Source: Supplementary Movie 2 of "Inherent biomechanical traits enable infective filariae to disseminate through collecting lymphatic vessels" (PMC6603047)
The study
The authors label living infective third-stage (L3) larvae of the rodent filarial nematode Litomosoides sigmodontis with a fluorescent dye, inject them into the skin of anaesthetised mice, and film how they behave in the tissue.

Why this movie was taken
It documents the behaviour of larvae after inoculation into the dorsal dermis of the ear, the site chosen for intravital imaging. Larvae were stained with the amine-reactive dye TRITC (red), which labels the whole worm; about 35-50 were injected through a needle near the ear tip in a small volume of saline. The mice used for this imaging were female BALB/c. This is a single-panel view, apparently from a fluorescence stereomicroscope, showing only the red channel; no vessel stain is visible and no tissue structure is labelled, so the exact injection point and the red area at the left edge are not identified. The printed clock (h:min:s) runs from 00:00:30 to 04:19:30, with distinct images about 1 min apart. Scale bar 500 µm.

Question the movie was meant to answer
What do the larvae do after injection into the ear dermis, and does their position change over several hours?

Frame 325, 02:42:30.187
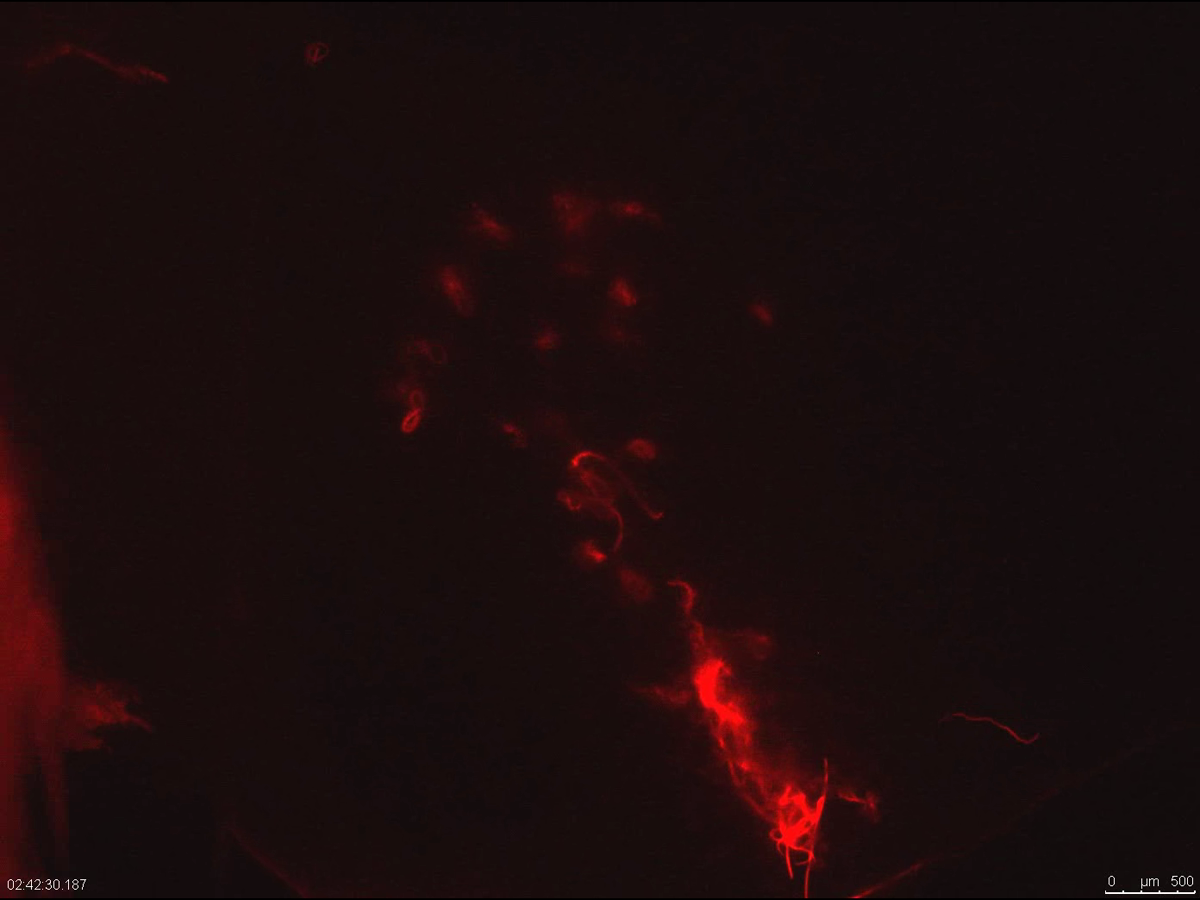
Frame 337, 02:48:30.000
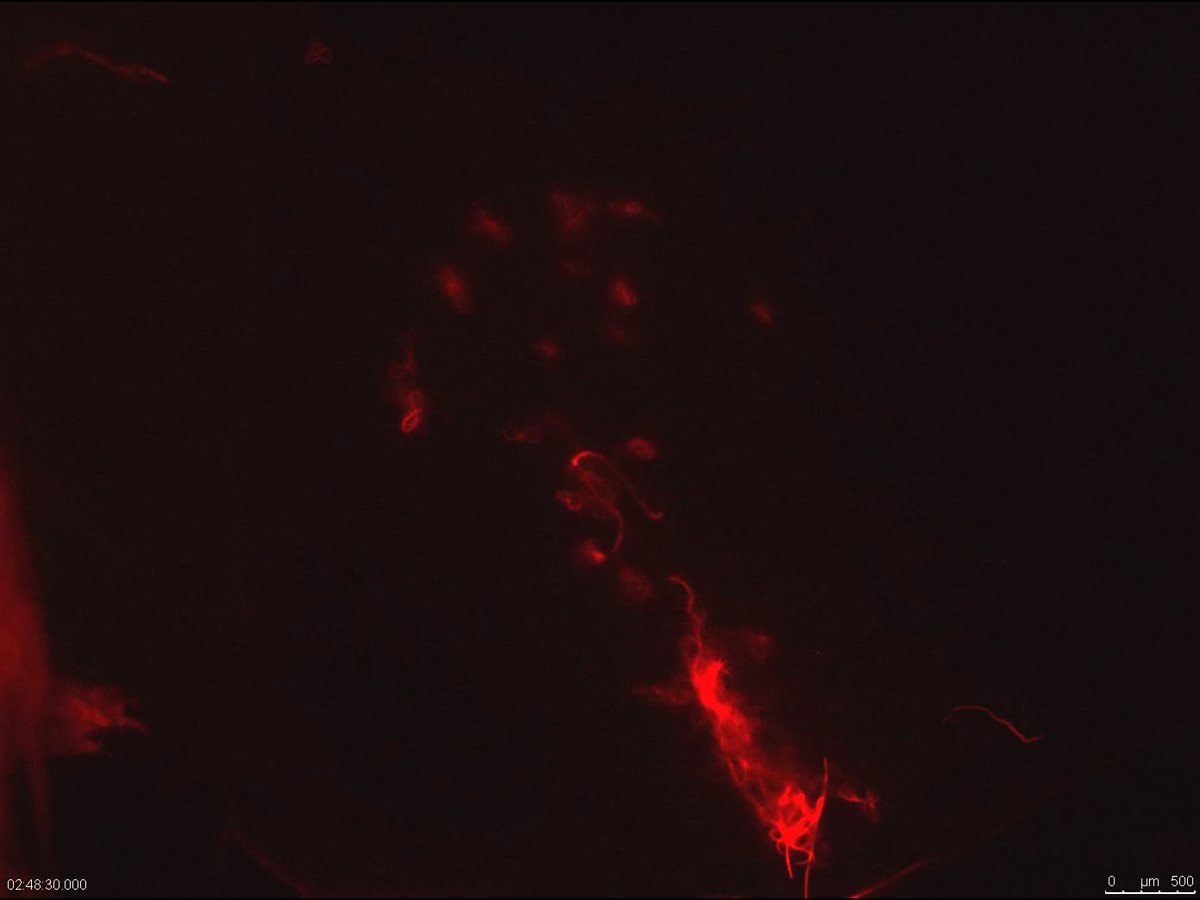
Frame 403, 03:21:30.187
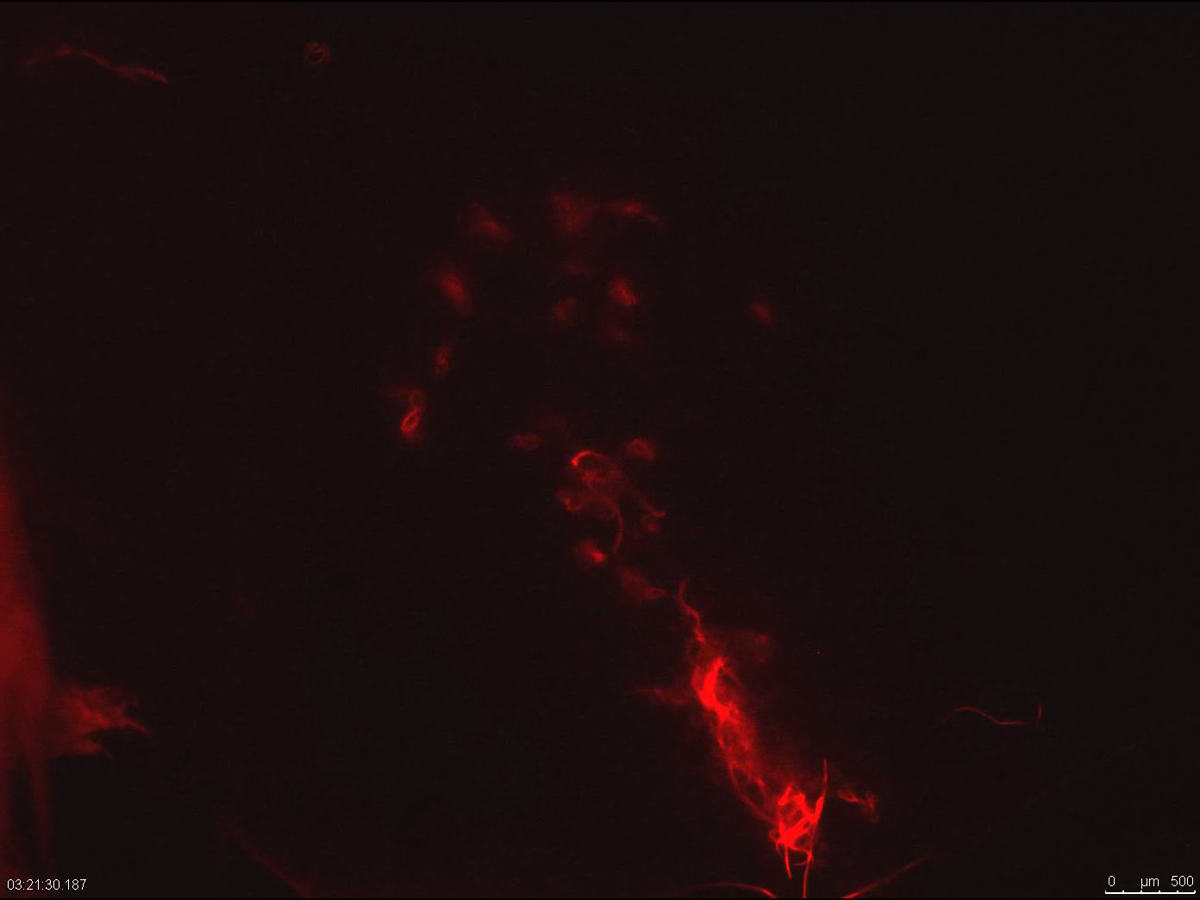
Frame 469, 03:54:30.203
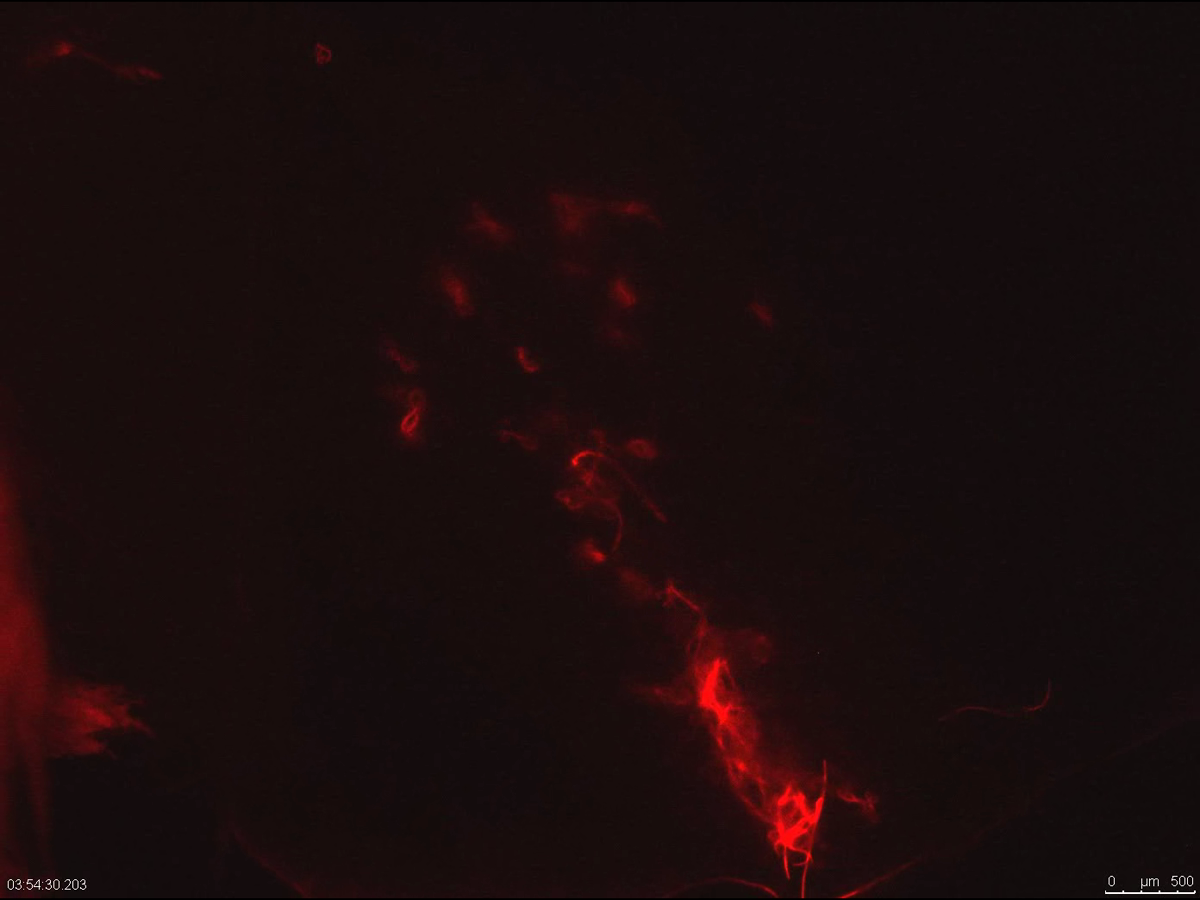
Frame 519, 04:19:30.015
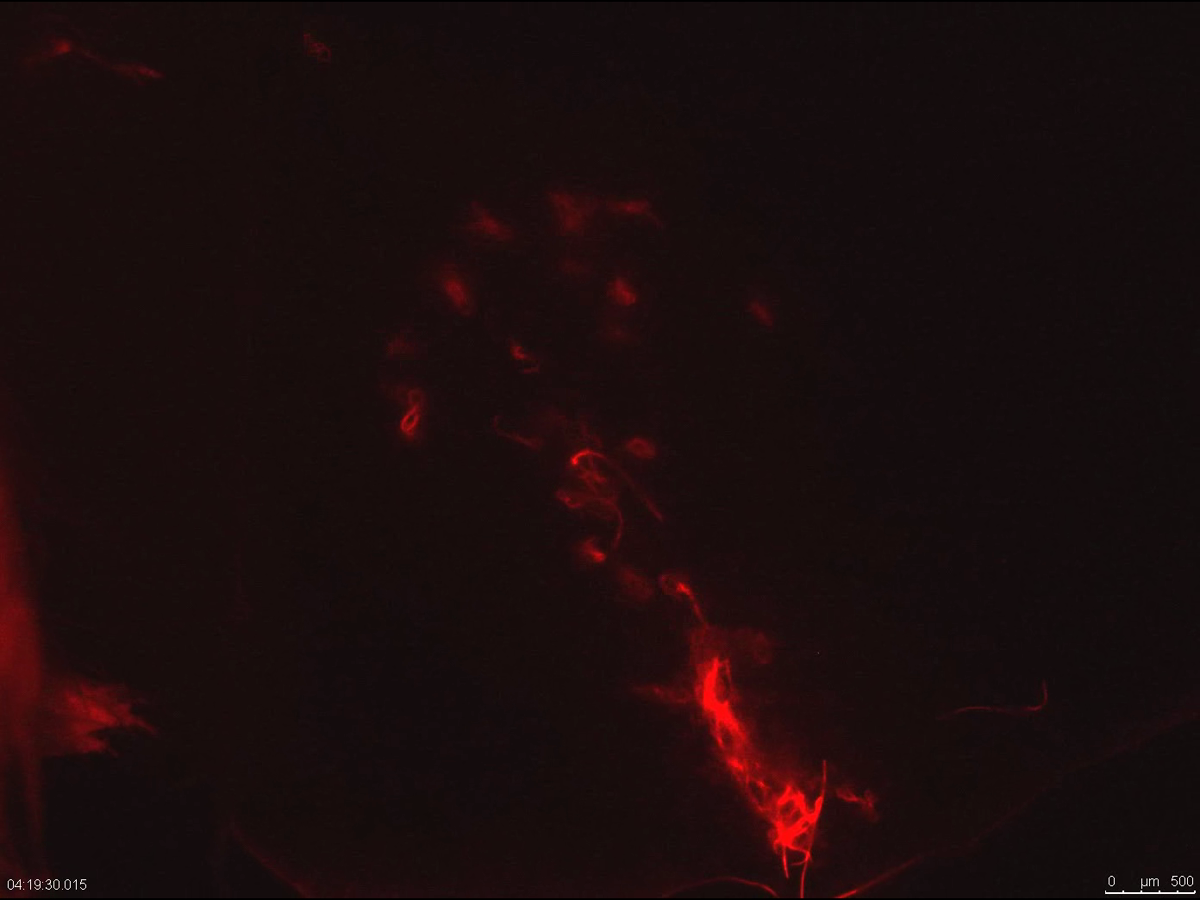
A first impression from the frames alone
The traveller stretches unusually straight along one line, then withdraws and repeats. Seen in the frames: a thin, nearly straight body spans several hundred micrometres from the pair toward the wanderer (clear at frame 489), and notes record similar reaches near frames 484, 506 and 515 with withdrawals between. Most other mobile worms are waved, hooked or coiled. Inference: a straight posture reused along one axis suggests a narrow guide, such as a cleft, a fibre-bounded track or the lumen of a vessel or lymphatic. From other work, these larvae leave skin by lymphatics, but no vessel is stained here.

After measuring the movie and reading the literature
Skin worm reaches repeatedly but not along one line
One worm larva in a mouse ear reaches out and pulls back several times in 18 minutes, but it swings through a strip many body-widths wide and is usually bent, so this film gives no sign of a narrow guide and fits the probing the authors already describe in general terms.

What cannot be tested comes first: nothing but worms is stained, so a vessel, cleft or pocket wall can be neither seen nor directly excluded, and the authors' own dermal probing movie (Movie 7) was not available.

What is seen concerns one larva in one movie. It does reach out and pull back. Its upper end is far out in 10 of 41 frames, in about six groups, with withdrawals between. Change in the area exceeds background in 37 of 37 steps and drift stays under a pixel. In some frames it touches the wanderer, so identity is not certain throughout.

The straight single line is not supported. Frame 489 is straight, but only 7 of 26 longer traces reach 0.95 straightness; others are arched, hooked or looped. The seven straightest point from 94 to 140 degrees and lie up to 111 um apart at the same height. The same kind of measure on a larva in a lymphatic collector in Movie 9 gives 8-30 um, although that is one larva and it mostly rests. The first reader's own refutation test, straight axes that differ, is met.

Straightness also fails as a sign of a lumen. Straight larvae occur in Movie 6, where the authors place the larva between vessels, and in Movie 4 dermis, while the collector larva is waved in some frames. Nor is it clearly unusual: whole traces are straighter than those of the lone worm (7/26 against 39/500, p=0.005), but pieces of matched length reverse this (27% against 38%). Neighbouring frames are not independent.

Two results limit my reading. The spread narrows to 39 um at the lowest height, so the body fans from a fixed base: an anchor, a narrow opening, or just the place where it is hidden. And Fig. 1e-g shows larvae coiled inside collectors, so bending excludes only a guide one worm wide, not a wide vessel or cleft.

The ordinary reading is a partly held larva probing without advancing. The source paper says 80-100% of ear-injected larvae stay in the pocket, citing this movie, and that larvae in dermis mostly make short back and forward movements. That this larva is one of those is inference. The same event was seen in none of four other movies, which were sampled, not exhaustively viewed. What is left as new is a count for one larva, so interest is low.

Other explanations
1. Guide about one worm wide along the reach: about 3%. For: 7 of 26 traces >=0.95 straight. Against: those 7 span 94-140 deg and up to 111 um sideways, where the Movie 9 larva stays within 8-30 um; that control is one larva, mostly resting after advancing.
2. Wide space whose walls steer the reaches (tissue cleft, pocket edge or dilated vessel): about 12% as the main cause. For: bounded strip, narrow base. The loops do not exclude a wide vessel: Fig. 1e-g shows larvae coiled in a collector and three coiled in a post-valve sinus. Against: nothing stained. 
3. Identity error between traveller, wanderer and pair members as the main cause of the apparent reaches: about 8%. For: they touch at 484, 506, 509 and 515. Against: the body is separate in most other frames.
4. Artefact of codec, drift or focus: about 2% (39 against; a check shows blocks that distort outlines).
5. Attraction to the neighbouring larva: not tested; reaches end near it but it lies at the far end of the strip.

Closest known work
Nearest, opened in passages: PMC6603047 (source). Same larvae and ear; general probing and pocket entrapment reported. Left as new: only the count and shape of reaches of one larva, a description and not a new phenomenon. PMC6978462, opened in passages: same labelled larvae in mouse ear; about half remain at the injection site at 3 h; larvae on exposed skin probe but do not enter; repeated reaches not found in passages read. PMC12350745, opened in passages: Strongyloides stercoralis repeats pushing, puncturing and crawling; aborted attempts in 1 of 17 larvae; on the skin surface, another species. PMC10676818, opened, but only references were returned. PMC12495621, PMC5438187, PMC8406770: search results only.

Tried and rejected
A check: lone worm cropped at wrong coordinates; its comparison (p=0.81) discarded for a check. A check: tip-height series contaminated by the wanderer; discarded. Movie 9 control in a check took the brightest pixel in each column and gave ranges up to 143 px at some positions; following the connected body removes these (no outliers). A check's straightness uses binned positions along the main axis and favours straight values, so Movies 4 and 6 are judged from images. My earlier draft said loops rule out a lumen; Fig. 1e-g contradicts that for wide parts of a collector, so the claim is narrowed to a guide one worm wide. It also listed frame 498 as withdrawn to y>=388; its tip is at 381.

